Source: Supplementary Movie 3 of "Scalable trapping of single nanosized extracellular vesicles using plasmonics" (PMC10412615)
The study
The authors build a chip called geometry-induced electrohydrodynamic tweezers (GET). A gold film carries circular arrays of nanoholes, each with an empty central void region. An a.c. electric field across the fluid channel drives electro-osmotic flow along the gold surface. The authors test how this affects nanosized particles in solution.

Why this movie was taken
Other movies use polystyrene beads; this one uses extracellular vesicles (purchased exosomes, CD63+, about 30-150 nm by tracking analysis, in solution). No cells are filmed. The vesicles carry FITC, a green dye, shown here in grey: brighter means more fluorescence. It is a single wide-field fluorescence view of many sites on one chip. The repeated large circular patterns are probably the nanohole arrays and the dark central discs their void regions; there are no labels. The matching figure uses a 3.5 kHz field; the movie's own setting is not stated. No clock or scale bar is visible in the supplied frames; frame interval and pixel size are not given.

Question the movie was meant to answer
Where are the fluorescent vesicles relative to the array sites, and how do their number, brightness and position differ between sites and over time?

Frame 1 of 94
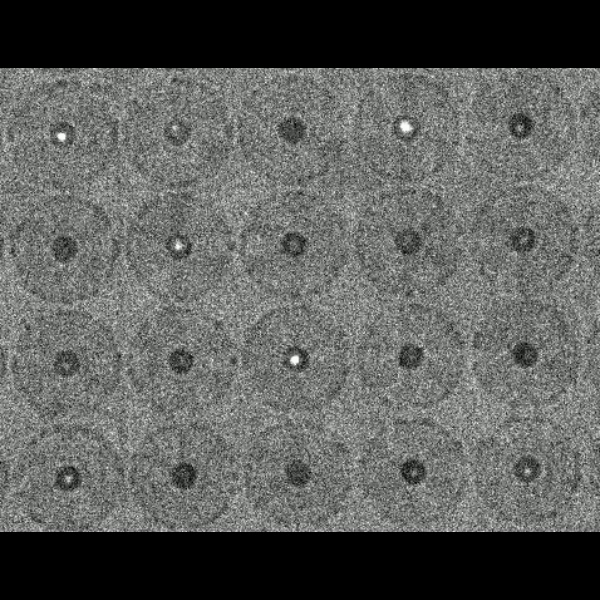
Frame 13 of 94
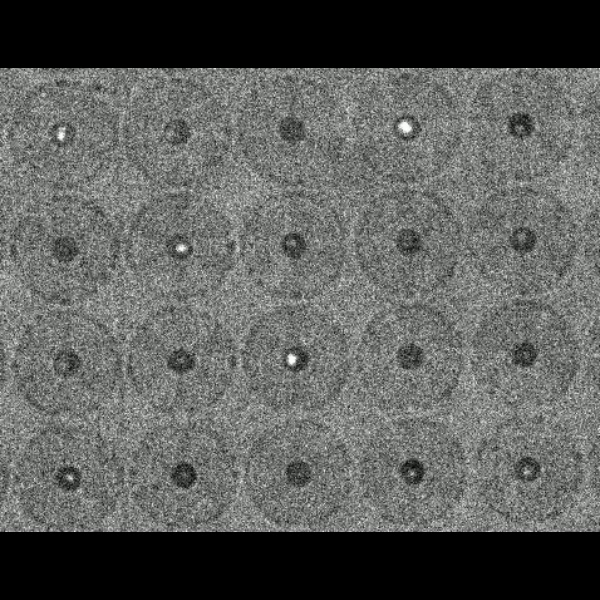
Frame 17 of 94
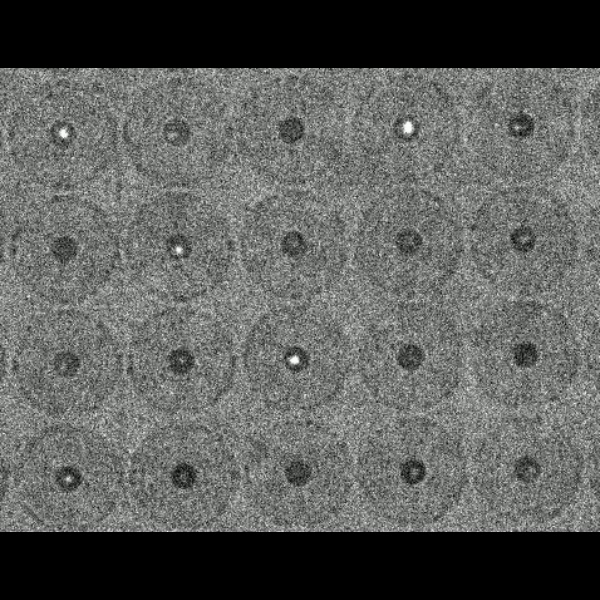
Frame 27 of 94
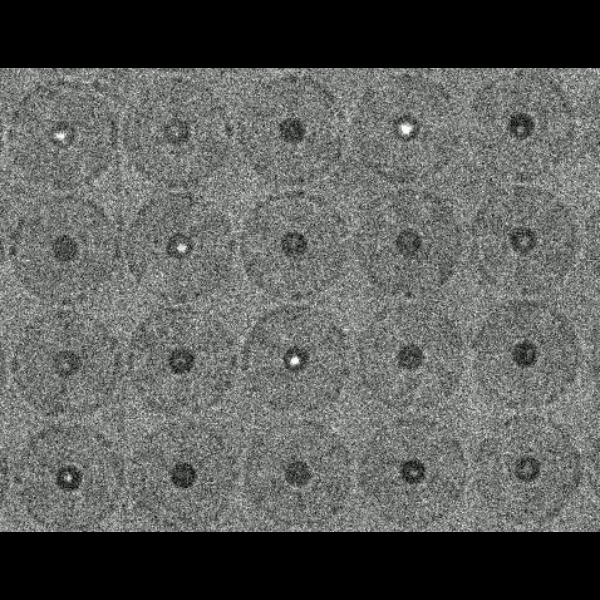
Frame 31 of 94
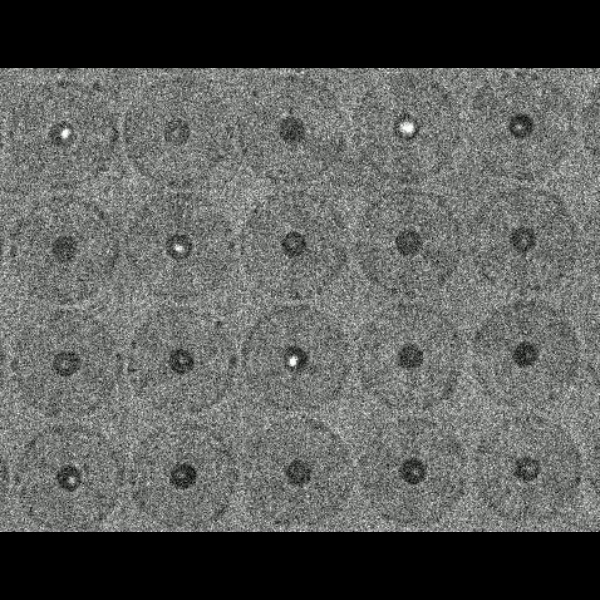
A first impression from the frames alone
One held vesicle or cluster loses more than half its FITC light while its neighbours keep theirs. Frames and notes: total light at this site is about a quarter lower by frame 27, falls again around frames 49-53, is about half by frame 79 and under half by frame 93, while the spot narrows and stays in its void. The other three bright sites do not decline, so lamp fading and chip-wide defocus are poor explanations. Inference: a more fragile dye load, dye leakage, a local pH change acting on fluorescein, or a cluster shedding members while still trapped. The last two would mean the cargo changes inside the trap. The brightest site is near the display ceiling, so a small loss there could be hidden.

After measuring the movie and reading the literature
One of four bright trapped vesicles dims
In one movie of many dye-labelled vesicles held side by side, one of the four bright ones, which the paper sized as a single 95 nm particle, smoothly lost about half its green light while the other three did not; the cause was not tested and ordinary dye bleaching is the likeliest guess.

The cause of this dimming cannot be tested with what was published: there is no light-dose series, second dye, frame interval or raw data. What can be tested is whether the dimming is real, and it is, for one of four bright vesicles in one movie.

Vesicles carrying the green dye FITC sit in the dark voids of a trapping chip. The movie has 47 distinct images, each shown twice. At row 3, column 3 the light falls by 55-59 % in wide apertures and by 46 % in a fit allowing for display clipping. Background, array pattern and image position stay constant, so lamp fading, drift and chip-wide defocus fail. Allowing for the spot's sideways movement leaves the rate unchanged, -1.38 +- 0.10 % per image. The unclipped second-row vesicle changes by +0.30 +- 0.16 %, and the two brighter ones do not fall, though clipping could hide a small loss.

Some results go against the first reading. The fall is gradual, without the reported drops. Most of the narrowing is the clipped centre shrinking. Across all 20 voids, a second, diffuse site also falls and two dim sites rise, so brightness changes in both directions here. And no other movie repeats it: the clearest vesicles in Movie 4 vary by about 10 %, beads in Movie 1 stay within about 6 %, and the single particle in Movie 13 within about 3 %, none with matched light dose.

A cluster shedding a few vesicles should step down. Simulated losses of one to ten equal steps never looked as smooth as the data, although even a true smooth decay passed that mark in only 30 % of runs. Shape and wander do not change. The paper's Fig. 3 shows this field and identifies the dimming spot as one 95 nm vesicle, imaged after trapping.

Bleaching is the likeliest explanation because FITC bleaches readily. But a single bleaching rate for all vesicles contradicts the steady neighbours, so differences in dye surroundings, self-quenching or replenishment must be inferred. Leakage and a change in height remain open; height was not measurable.

The paper plots position and size in Figs 3 and 4, not brightness over time (text). The closest paper opened describes FITC fading on stained cells. What remains new is one unequal fader among four, with no known cause: a caution against reading a held vesicle's brightness as its size, rather than a finding about vesicle biology.

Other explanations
1. Dye leaving the vesicle, about 15 %. For: smooth, object-specific. Against: no direct evidence; the label chemistry is not described.
2. Height change in the trap, about 15 %. For: height is not measurable here; the array beams emission; the spot drifts weakly in y (rho -0.34, p 0.02) and its brightness varies weakly with x, about 2.5 % per px. Against: correcting for lateral position leaves the slope unchanged and the spot narrows rather than blurs.
3. Cluster shedding members, about 10 %. Against: in 60 simulations per case, 1-10 equal steps never gave as large an advantage to the smooth model, 20 steps did in 7 %; the spot is not more elongated than neighbours and wander does not grow; SEM afterwards shows one 95 nm object. Limits: a true exponential reached the mark in only 30 % of runs; many tiny members remain possible; SEM came after trapping.
4. Local pH change, about 3 %. Against: equivalent traps do not fall.
5. Local lamp or display artefact or other, about 7 %. Background is stable, but the display is contrast-stretched and clipped.

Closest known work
Nearest: PMC3584473 (opened): FITC on antibody-stained cells fades under continuous light and faster than Alexa 568. Same dye and same kind of loss; differs in being cells, with no object-to-object comparison. Left as new: only that 1 of 4 bright vesicles in one field faded while the others held, without a known cause.
PMC10412615 (opened): same vesicle; size and wander, no brightness over time.
PMC13002945 (opened, passages): related trap, label-free EVs; names photobleaching as a limit, no fading vesicle in the passages read.
PMC8745383 (opened, passages): single EVs vary in fluorophore number; GFP, not trapped.
PMC13145352 (opened, passages): uneven EV dye labelling; no time course in the passages read.
PMC9417910 (not opened): unbound dye in labelled EVs.
7 open-access searches found no report of unequal fading of vesicles held side by side.

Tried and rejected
Lamp fading, image drift, chip-wide defocus, spliced frames: stable background and array; only exact doubling of frames. Clipping as cause: a clip-aware fit still loses 46 %. Lateral position as cause: slope unchanged. A few discrete losses: disfavoured. Two particles, as in bead Movie 2: aspect ratio no larger than neighbours. Growing wander: not seen. The first Gaussian fit hit its background bound here and was replaced.

